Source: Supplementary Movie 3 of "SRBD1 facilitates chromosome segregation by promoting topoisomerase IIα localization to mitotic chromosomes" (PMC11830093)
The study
The authors examine what SRBD1, a little-studied protein that binds histones and nucleic acids, does in dividing human cells. In HCT116 colon carcinoma cells both SRBD1 copies carry a degron tag (mAID-mClover), so that adding the auxin analogue 5-Ph-IAA rapidly destroys the protein.

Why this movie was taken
It shows a cell of degron clone 1 treated to remove SRBD1; matching movies show DMSO-treated controls. Cells were held in late G2 with the CDK1 inhibitor Ro-3306 for 16 h, given 1 µM 5-Ph-IAA for 1 h, then washed to release them into mitosis immediately before imaging. Red is H2B-mCherry, a histone marker of DNA; no other channel is shown. Single panel, live spinning-disk confocal, 60x objective. The methods give 12-16 z-planes 1 µm apart every 2 min for synchronized cells; how the planes were combined is not stated. Many frames in the file are repeats, so file frames do not equal time points. No clock or scale bar is visible in the frames supplied.

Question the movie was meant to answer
When SRBD1 is removed in late G2, how do the chromosomes look and behave as the cell goes through mitosis, and what do they look like afterwards?

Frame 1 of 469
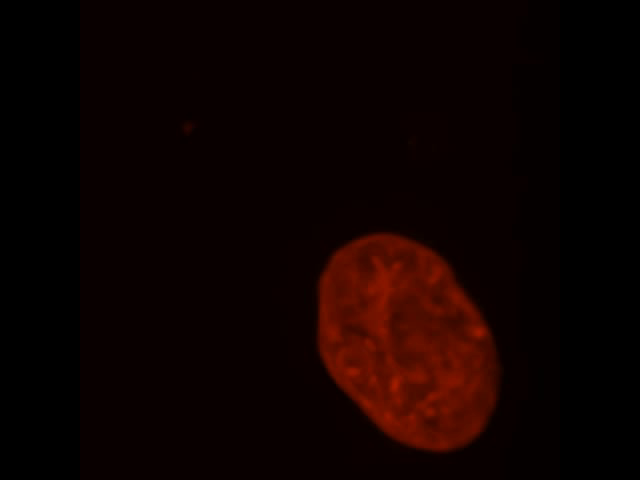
This HCT116 cell sits at the threshold of mitosis, its duplicated genome still enclosed in an interphase-type nucleus. H2B-mCherry, built into nucleosomes, fills a large, smooth-edged oval. Chromatin inside is a diffuse mesh with brighter clumps and a bright rim, probably compact heterochromatin, some of it at the nuclear envelope. The darker areas are probably nucleoli, which exclude most chromatin, and the forked bright band between them may be chromatin lining a nucleolus or an envelope fold. No separate rod-like chromosomes are visible, so this fits late G2, or at most the very start of prophase.

Ro-3306 held the cell here by blocking CDK1. With the drug washed out, cyclin B-CDK1 should become active. In normal mitosis it triggers condensin-driven compaction and envelope breakdown; topoisomerase II untangles sister DNAs, spindle microtubules align the chromosomes, and separase cuts cohesin so the sisters part at anaphase.

SRBD1 should already be largely degraded, although its mClover signal is not shown. Because the protein was removed after replication, the movie asks whether chromosomes need it during mitosis itself to compact, resolve and separate cleanly into two normal nuclei. Nothing in this nucleus yet reveals a defect.

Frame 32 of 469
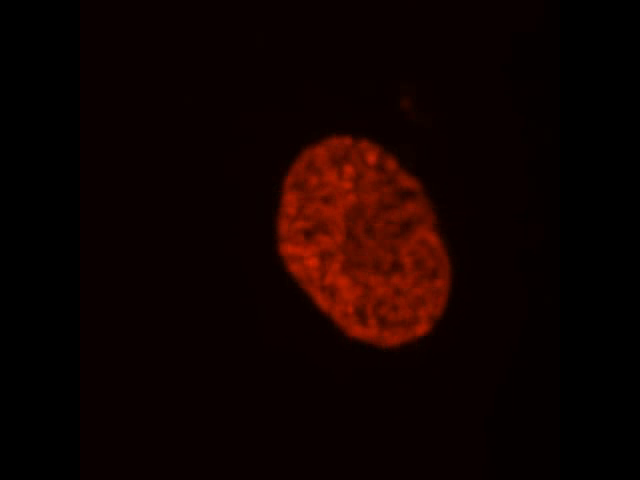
The cell has entered prophase: its diffuse interphase chromatin is folding into chromosomes inside a nucleus that is still closed. The H2B mesh first turns granular, then coarsens into short, winding threads separated by darker gaps, most clearly around the nuclear periphery. The nucleus keeps its smooth oval outline, so the envelope is probably intact, although no envelope marker is shown.

This gradual change fits CDK1 becoming active after Ro-3306 washout. In other human cells, condensin II begins compaction inside the prophase nucleus, while most condensin I stays in the cytoplasm until the envelope breaks down; topoisomerase II helps sister DNAs disentangle. The large chromatin-poor region persists and is probably a nucleolus that has not yet fully disassembled, with threads crowding its edge.

If SRBD1 is depleted as intended, its loss does not prevent condensation from starting. Individual chromosomes cannot yet be traced, so whether they compact and resolve normally remains open.

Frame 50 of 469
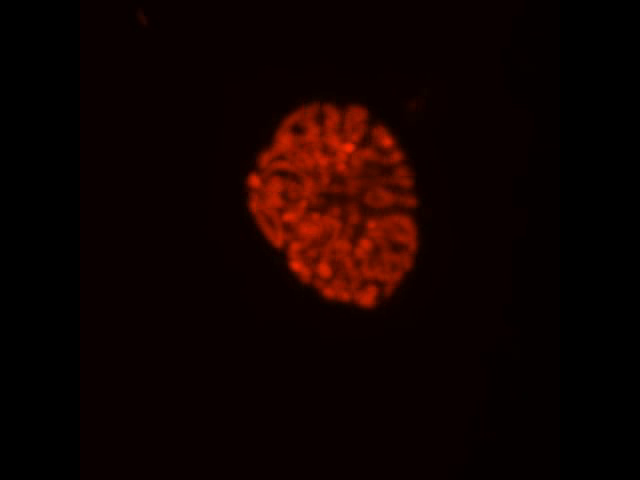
The cell has moved to late prophase, as the fine chromatin threads compact into thicker, separate chromosomes. H2B-mCherry becomes brighter along each thread and dimmer between them, as expected when the same nucleosomes are packed into a smaller volume. If each distinct image is a 2-min time point, this took only about 6 min.

Chromosomes now end or loop at the nuclear edge with gaps between them, turning the smooth outline scalloped. Condensing chromatin is probably pulling away from the lamina, with some contacts remaining. The set still holds a rounded nuclear shape, so the envelope is either intact or only just failing; the deep cleft on one side could be a centrosome-driven fold, but no spindle or envelope marker can confirm this. The chromatin-poor region has shrunk and threads now cross it, consistent with nucleolar disassembly.

SRBD1 loss therefore does not block prophase compaction here. Sister chromatids cannot be told apart, so their resolution remains untested.

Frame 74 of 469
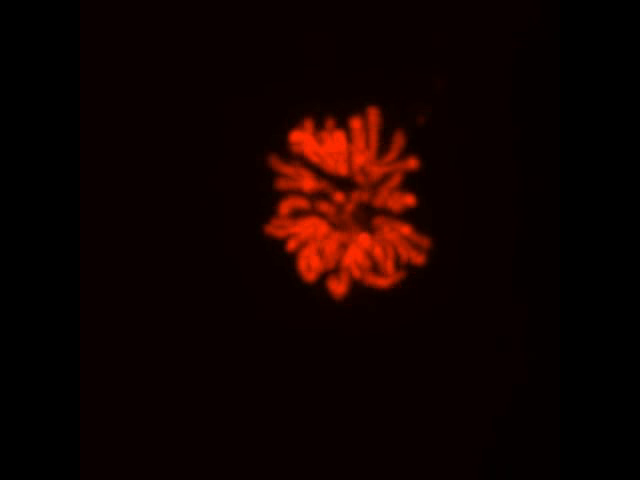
The cell has passed from prophase into prometaphase, and its chromosomes are now probably being organised by the spindle. The threads first thickened into traceable, winding chromosomes and a central space opened, while the set still kept its oval outline. Within the next time point or two (about 8 min for the whole interval at 2 min per image), that outline was lost and the chromosomes regrouped into a tighter rosette, with rod-like arms pointing outward. Envelope breakdown probably occurred in this step.

In other human cells, a rosette forms as kinetochores gather around the nascent spindle while chromokinesins push arms outward along microtubules. The nearly empty centre would then be the spindle, viewed roughly along its axis, though neither microtubules nor kinetochores are labelled. Envelope loss would also admit condensin I, which could help explain the shorter, straighter arms.

SRBD1-depleted chromosomes can therefore compact into rods and begin congressing. Some neighbouring arms merge in dense clumps, but crowding or optical overlap could explain this, and sister resolution remains unseen.

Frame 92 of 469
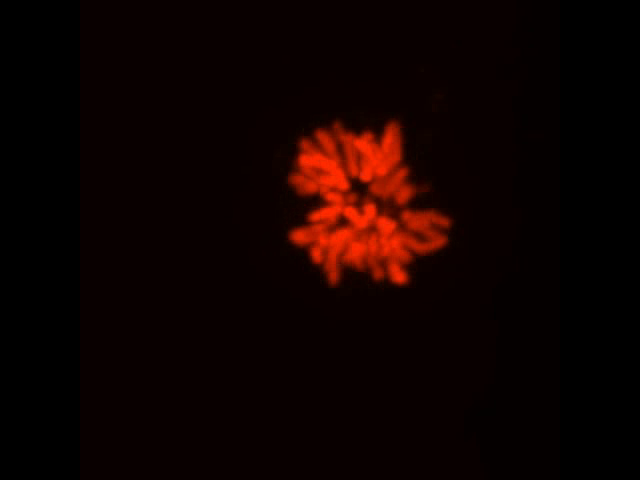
The SRBD1-depleted cell is still in prometaphase, drawing its chromosomes inward as they become shorter and stubbier. Over roughly three time points (about 6 min at 2 min each), the rosette contracts, mainly along its longer dimension. Long, curved arms give way to blunter rods, and short chromosomes or chromosome segments come to occupy much of the open centre.

The shortening fits continued condensin-driven compaction, although arms tilting out of the focal plane could exaggerate it. The inward movement is probably kinetochores exchanging lateral contacts for end-on microtubule attachments as the spindle matures. In other human cells, chromosomes often first form a ring around the spindle and later fill its interior. Outward-pointing arms still fit polar ejection forces.

Seen roughly along the spindle axis, a metaphase plate would look like a disc, so alignment cannot be judged yet. Some rods lie side by side in pairs or loops, but these could be sister chromatids, two arms of one chromosome or neighbours. Compaction and gathering therefore continue without SRBD1, while sister resolution remains unsettled.

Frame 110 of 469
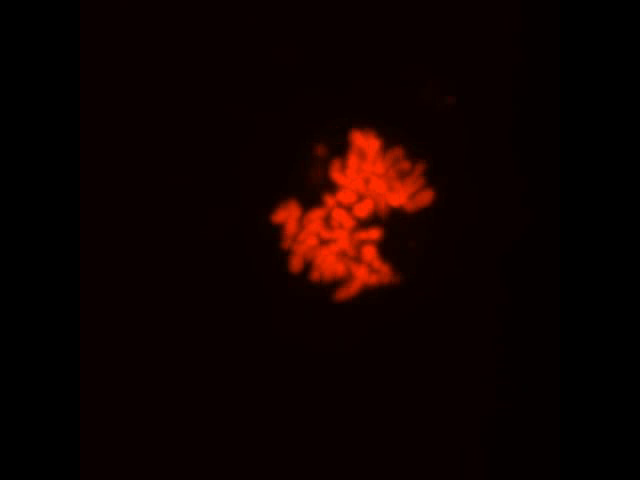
The SRBD1-depleted cell is still in prometaphase, its spindle probably swinging into a new orientation while chromosomes congress. Over about three time points (some 6 min), the rosette's open centre closes. Its chromosomes become an hourglass with deep notches on opposite sides, and the whole assembly then appears to turn by tens of degrees. The notches probably mark the two spindle poles, with chromosomes gathered between and around them and arms splayed outward by polar ejection forces. If so, the spindle is no longer viewed along its axis as in the earlier rosette, which suggests it has tilted toward the imaging plane. Cortical dynein pulling on astral microtubules could do this, although neither is labelled.

The two lobes are not separating sisters, because short chromosomes still bridge the waist. The faint spot beside one notch could be a chromosome out of focus near a pole.

Many chromosomes now look like short, blunt rods, but some stay bent or looped and no tight plate has formed. Alignment is incomplete, which does not yet indicate a defect.

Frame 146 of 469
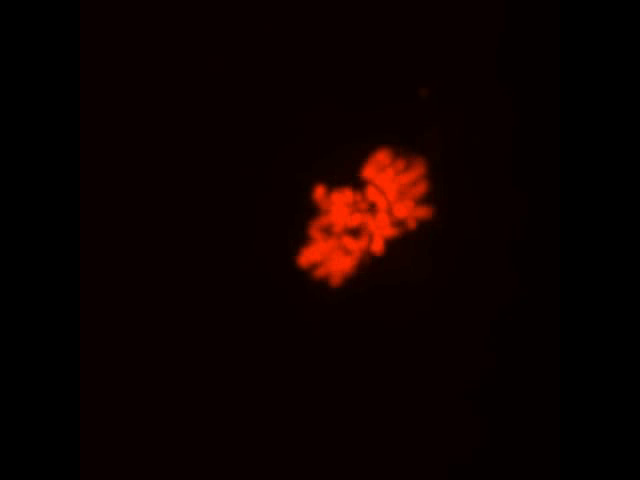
The SRBD1-depleted cell is drawing its scattered chromosomes into a rough metaphase plate, probably seen nearly edge-on. Over about six time points (some 12 min at 2 min each), the broad hourglass narrows by about a third into a bar between the two presumed poles. The faint spot noted earlier beside one notch becomes a distinct outlying chromosome, curls back towards the nearer lobe, and is no longer separate by the end. In other human cells, CENP-E carries such pole-proximal chromosomes along microtubules to the equator; here it may simply have left the focal plane. The whole set also swings slightly one way and then further the other, ending past its starting angle, so the spindle is probably still turning under dynein pull rather than settled.

The plate remains ragged, with gaps in the middle and splayed arms, and it loosens slightly at the last time point, perhaps through tilt. No sister sets are parting, so the spindle checkpoint may still be restraining anaphase. SRBD1 loss permits substantial congression. A DMSO-treated cell of the same clone is at least as loose this long after envelope breakdown, so the looseness is not evidence of a defect.

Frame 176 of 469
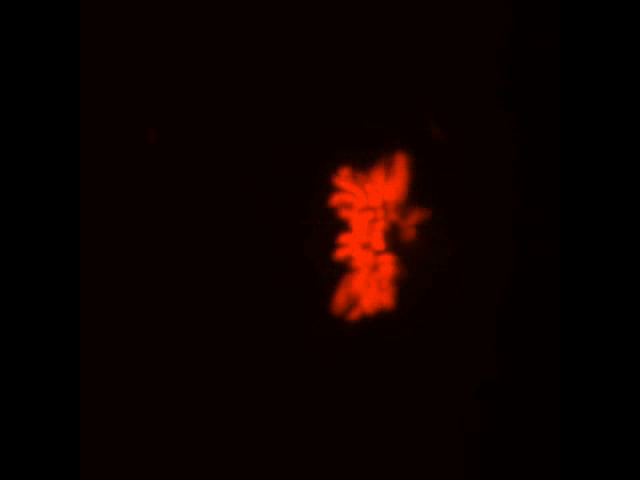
The SRBD1-depleted cell is now assembling a recognisable metaphase plate, though at least one chromosome still lies outside it. Over about five time points (some 10 min), the set first reopens into a notched hourglass, then narrows to a bar. This makes the earlier loosening look like a passing state, probably spindle tilt or chromosomes still oscillating. In the last two time points the bar swings by tens of degrees and becomes straighter, so the spindle is still rotating, probably under cortical dynein pull.

The narrowing fits more kinetochores becoming bi-oriented, with arms left projecting from both faces. A dim, bent chromosome sits off one face, probably toward a pole and partly out of focus. A similar rod appeared there earlier and seemed to rejoin, but they cannot be shown to be the same one. One unattached kinetochore can sustain the spindle checkpoint, which would explain why no sisters are parting some 35 min after probable envelope breakdown. This is not a delay by itself: a DMSO-treated cell of the same clone, counted the same way, is still gathering a looser plate at this stage.

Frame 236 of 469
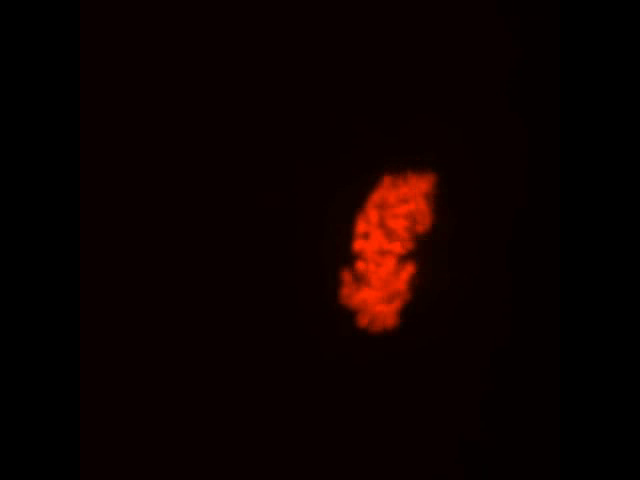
The SRBD1-depleted cell completes most of its alignment, then abruptly reorganises its plate, probably at the start of anaphase. Over ten time points (some 20 min), the outlying chromosome approaches the plate and is no longer distinguishable, so it probably congressed, unless it left focus. The plate swings by about 30 degrees and then back to its starting angle, suggesting the spindle is still rocking. Its waist stays narrow while long arms splay from both ends.

Within the last time point, the plate becomes slightly shorter and broader, the splayed arms disappear and its flanks become more even, around a mottled interior. This fits separase having cut cohesin: kinetochores would lead sisters poleward while arms trail inward, as falling CDK1 activity weakens polar ejection. However, no clear gap divides two sets, and a tilted plate could look similar.

The plate therefore forms without SRBD1, and this change comes about 55 min after probable envelope breakdown. Two DMSO-treated cells, counted the same way, entered anaphase after about 65 and 95 min, so alignment was not slow here. Whether sisters separate cleanly remains unseen.

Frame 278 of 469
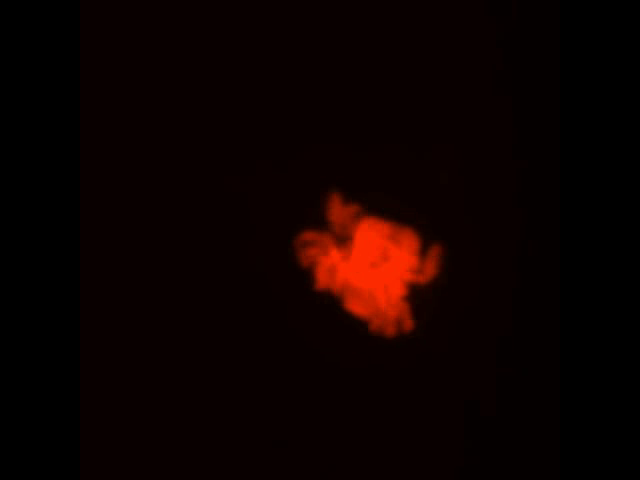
The SRBD1-depleted cell has entered anaphase, but its chromosomes are not becoming two clean daughter sets. Over about seven time points (some 14 min), the bar first opens within 2 min into a broad oval crossed by fine threads with bright points, then into a ring-like assembly with a dark centre. DMSO-treated cells pass through the same threaded oval and ring as anaphase starts, so this is probably sisters beginning to part, not a plate turning face-on. In those cells two clear sets stand apart about 4 min later. Here the centre instead fills in, and over about the last four time points H2B gathers into a dense, bright mass with dimmer, blunt arms left outside it.

Sisters that began to part but stayed entangled or bridged were probably drawn back together, as incomplete decatenation by topoisomerase II would allow. In Drosophila cells depleted of topoisomerase II, chromosomes still congress and cells degrade cohesin and leave mitosis, yet sisters stay joined (PMC2525683). Two sets overlapping along the viewing axis cannot be excluded, but an SRBD1-depleted cell of a second clone forms a similar dense mass. The packing is hard to credit to normal late anaphase, where light microscopy reported further compaction but electron microscopy found chromosome volume rising (PMC11346515).

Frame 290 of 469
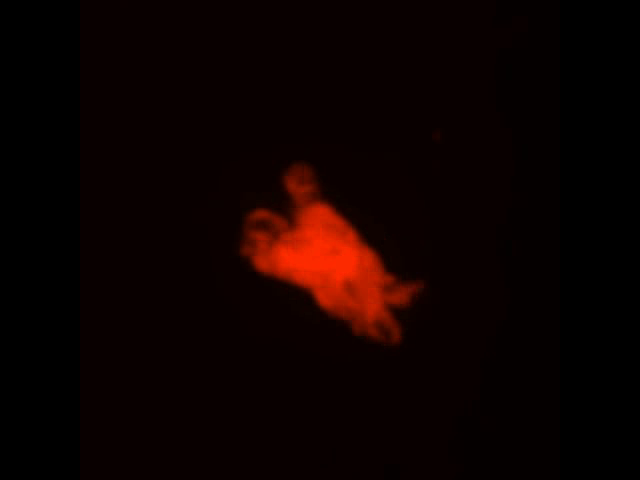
The SRBD1-depleted cell's chromosomes are stretching into a longer, narrower mass but still not parting into two sets. Over about two time points (some 4 min at 2 min each), the compact cluster lengthens by about a third. Dense H2B runs unbroken through its middle, and dimmer arms, some curved into loops, extend from both ends.

The stretch lies closer to the former spindle axis than to the former plate, so it probably reflects anaphase force, from spindle elongation or an ingressing furrow, acting on sisters that remain entangled or bridged. Neither spindle nor cortex is labelled. An SRBD1-depleted cell of a second clone draws out its dense chromatin in the same way, whereas DMSO-treated cells have two separate sets well before this stage. A thick plate rotating toward edge-on is therefore an unlikely explanation. The loops could be folded arms or neighbouring chromosomes stuck together, but overlap between planes could also produce them.

The chromosomes no longer form a single round clump, and nothing yet resembles a re-forming nucleus. By now, about 18 min after the plate first broadened, sister separation has failed to keep pace with the rest of anaphase.

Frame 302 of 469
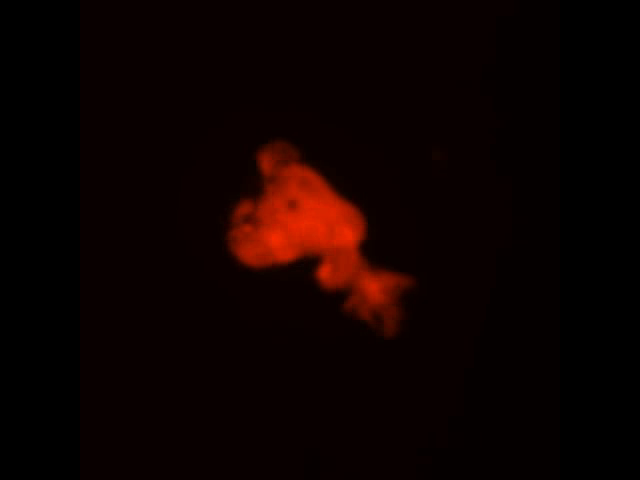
The SRBD1-depleted cell is probably leaving mitosis with its chromatin still joined and unevenly distributed. Over about two time points (some 4 min), the elongated mass pinches into one large body, a small bulb and a ragged distal knot, linked by narrow necks of H2B. The large body becomes smoother and more even, its arms blur into rounded lobes, and its brightest core dims. This fits chromosomes merging and starting to decondense, perhaps as an envelope re-forms, although some blurring could be focus.

The necks and smooth lobes fit sisters that failed to separate fully, through persistent DNA entanglement or cohesion, and remain joined as bridges. A cleavage furrow could be squeezing the chromatin at the necks, but the cell cortex is unlabelled. In an SRBD1-depleted cell of a second clone the drawn-out mass also pinches in the middle, though into two lobes of more similar size, so the strong inequality here need not be typical. The small knot need not be one daughter's whole set; a second set could overlap the large body along the viewing axis.

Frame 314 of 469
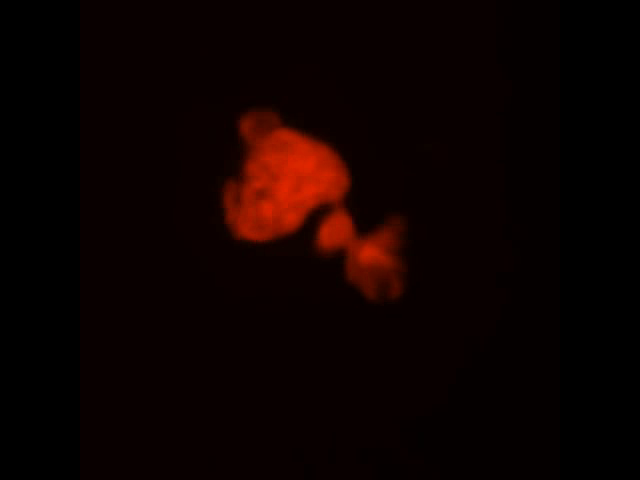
The SRBD1-depleted cell continues out of mitosis, rebuilding nuclei around chromatin that is unequally divided and still connected. Over about two time points (some 4 min), the largest body rounds up and its even H2B gives way to a mottled mesh with darker pockets. This fits chromosomes decondensing inside a re-forming, lobed nucleus, with side lobes where some chromatin did not merge with the main mass.

The bulb becomes a smooth oval as its broad link to the large body thins to a narrow strand, so it may be chromatin caught in a bridge and gaining its own envelope. The distal knot opens into a dimmer fan, with a bright spot near the neck that could be chromatin still compacted or bunched there. A furrow or continued pulling could be narrowing the connections.

This strengthens the case for incomplete sister separation, probably through unresolved DNA links. Whether the bridge breaks, and whether the large body holds both sister sets, remains unknown.

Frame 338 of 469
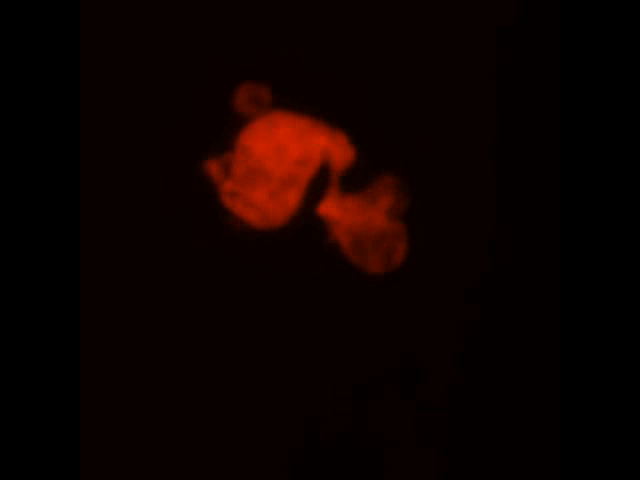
The SRBD1-depleted cell is settling into an interphase-like state with two unequal, lobed nuclei still tied by a chromatin bridge. Over about four time points (some 8 min at 2 min each), the distal knot swells into a rounded body with a dim, mottled interior, as expected when chromosomes decondense inside a re-forming envelope. The bulb flattens and joins this body, so it was probably not sealing into its own envelope, as I suggested, but belongs to the smaller nucleus, unless the two merely overlap in projection.

The strand to the large nucleus lengthens but does not break, and the large nucleus draws out into a beak where it attaches. This suggests tension, perhaps from daughters moving apart or a furrow, neither labelled. A side lobe rounds into a nearly detached sphere with a dim centre, probably a micronucleus or bleb.

Decondensation therefore proceeds without SRBD1 despite incomplete separation, with unresolved DNA links the likely cause. Whether cytokinesis occurred remains unknown.

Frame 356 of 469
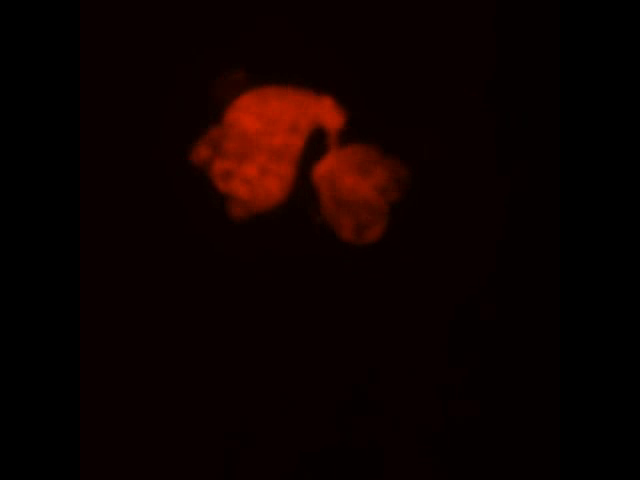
The two daughter nuclei keep expanding and remodelling towards interphase, and the chromatin bridge between them holds. Over about three time points (some 6 min at 2 min each), the smaller nucleus changes from an angular fan to a fuller, smoother, still lobed body. This fits nuclear import through a re-formed envelope, swelling the nucleus as its chromosomes decondense. The large nucleus becomes more mottled on the side away from the bridge, where dark pockets may be new nucleoli or gaps between incompletely merged chromosomes, and its side lobes become more prominent.

The bridge stays thin and continuous but no longer lengthens, perhaps partly because the smaller nucleus swells around its end. The beak persists, so the link probably still constrains nuclear shape, though increasing tension is not evident. The presumed micronucleus nearly fades from view, probably by leaving focus; H2B loss cannot be excluded.

Nuclear rebuilding therefore does not resolve the connection, consistent with persistent sister DNA links after SRBD1 loss. Whether a membrane separates the daughters remains unseen.

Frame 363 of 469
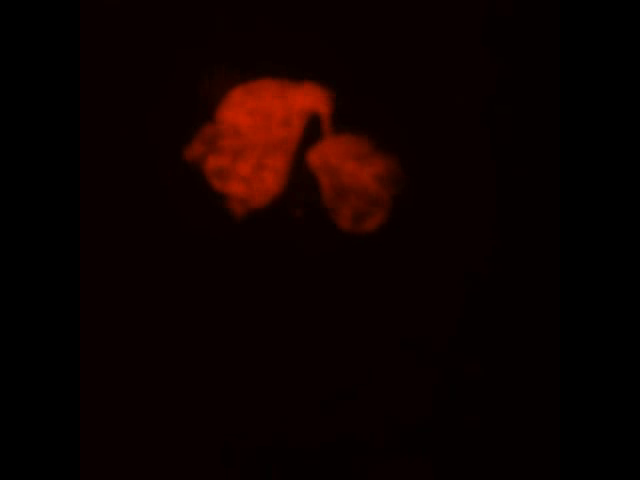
The two daughter nuclei hold their arrangement over what is only one new time point (about 2 min), and the chromatin bridge stays unbroken. Both nuclei shift together in the same direction and their spacing barely changes, so the cell or field probably moved rather than the daughters pulling apart. The beak of the large nucleus loses its angular tip and becomes a blunter hook leading into the bridge. The re-formed envelope and its chromatin may be relaxing there, though a slight turn or focus change could look the same.

The smaller nucleus shows a darker interior and a more distinct rim at its far end, which fits continued decondensation, with chromatin probably lying along the envelope. The presumed micronucleus is now almost undetectable. A very faint H2B spot lies between the nuclei, possibly a small chromatin fragment, but it is too weak to interpret.

The connection left after SRBD1 loss therefore persists as the nuclei rebuild, without clear evidence of rising tension.

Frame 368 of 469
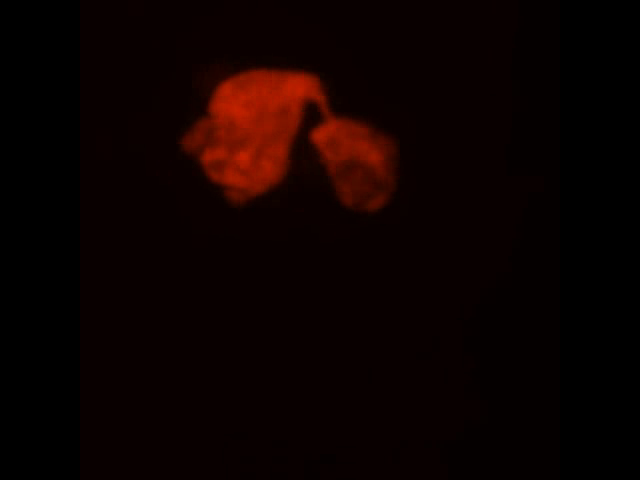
The bridged daughter nuclei continue their slow return towards interphase, with little new over what is probably one time point (about 2 min). The smaller nucleus shows the clearest change: its dim interior broadens into a larger pocket bounded by brighter H2B at the edge. This fits chromosomes decondensing and lying along a re-formed envelope, around a chromatin-poor space that may include a forming nucleolus, though a slight turn or focus change could contribute.

The smaller nucleus also shifts and tilts relative to the larger one, swinging the bridge from upright to oblique without breaking it or clearly lengthening it. The link therefore behaves as a flexible tether between nuclei that can still move. The large nucleus again tapers smoothly into the bridge, so the blunter hook I read as possible relaxation was probably just a change of angle. Its side lobes persist, and the faint spot between the nuclei is gone, so it cannot be counted as a chromatin fragment.

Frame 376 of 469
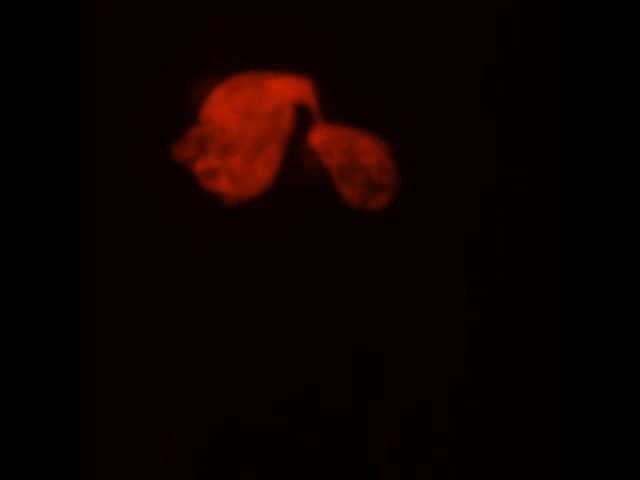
The bridged daughter nuclei continue to rebuild without resolving their connection, over what is probably one new time point (about 2 min). The smaller nucleus rounds into a smoother teardrop, its narrow end leading into the bridge, as expected if a swelling, re-formed envelope is still held at one point. H2B strands now cross its dim interior, so the broad pocket in my last note was probably partly a matter of angle or focus and is weak evidence for a nucleolus.

The large nucleus also smooths at its lower end, where one projecting lobe becomes less prominent; it may be merging with the main body or turning out of view. The other side lobe persists, beside a small ring of H2B around a dark pocket. H2B stays bright at both ends of the bridge, perhaps because chromatin is bunched there, but the link neither breaks nor clearly stretches.

Faint H2B reappears beside the smaller nucleus near the bridge, so an out-of-focus fragment or micronucleus remains possible.

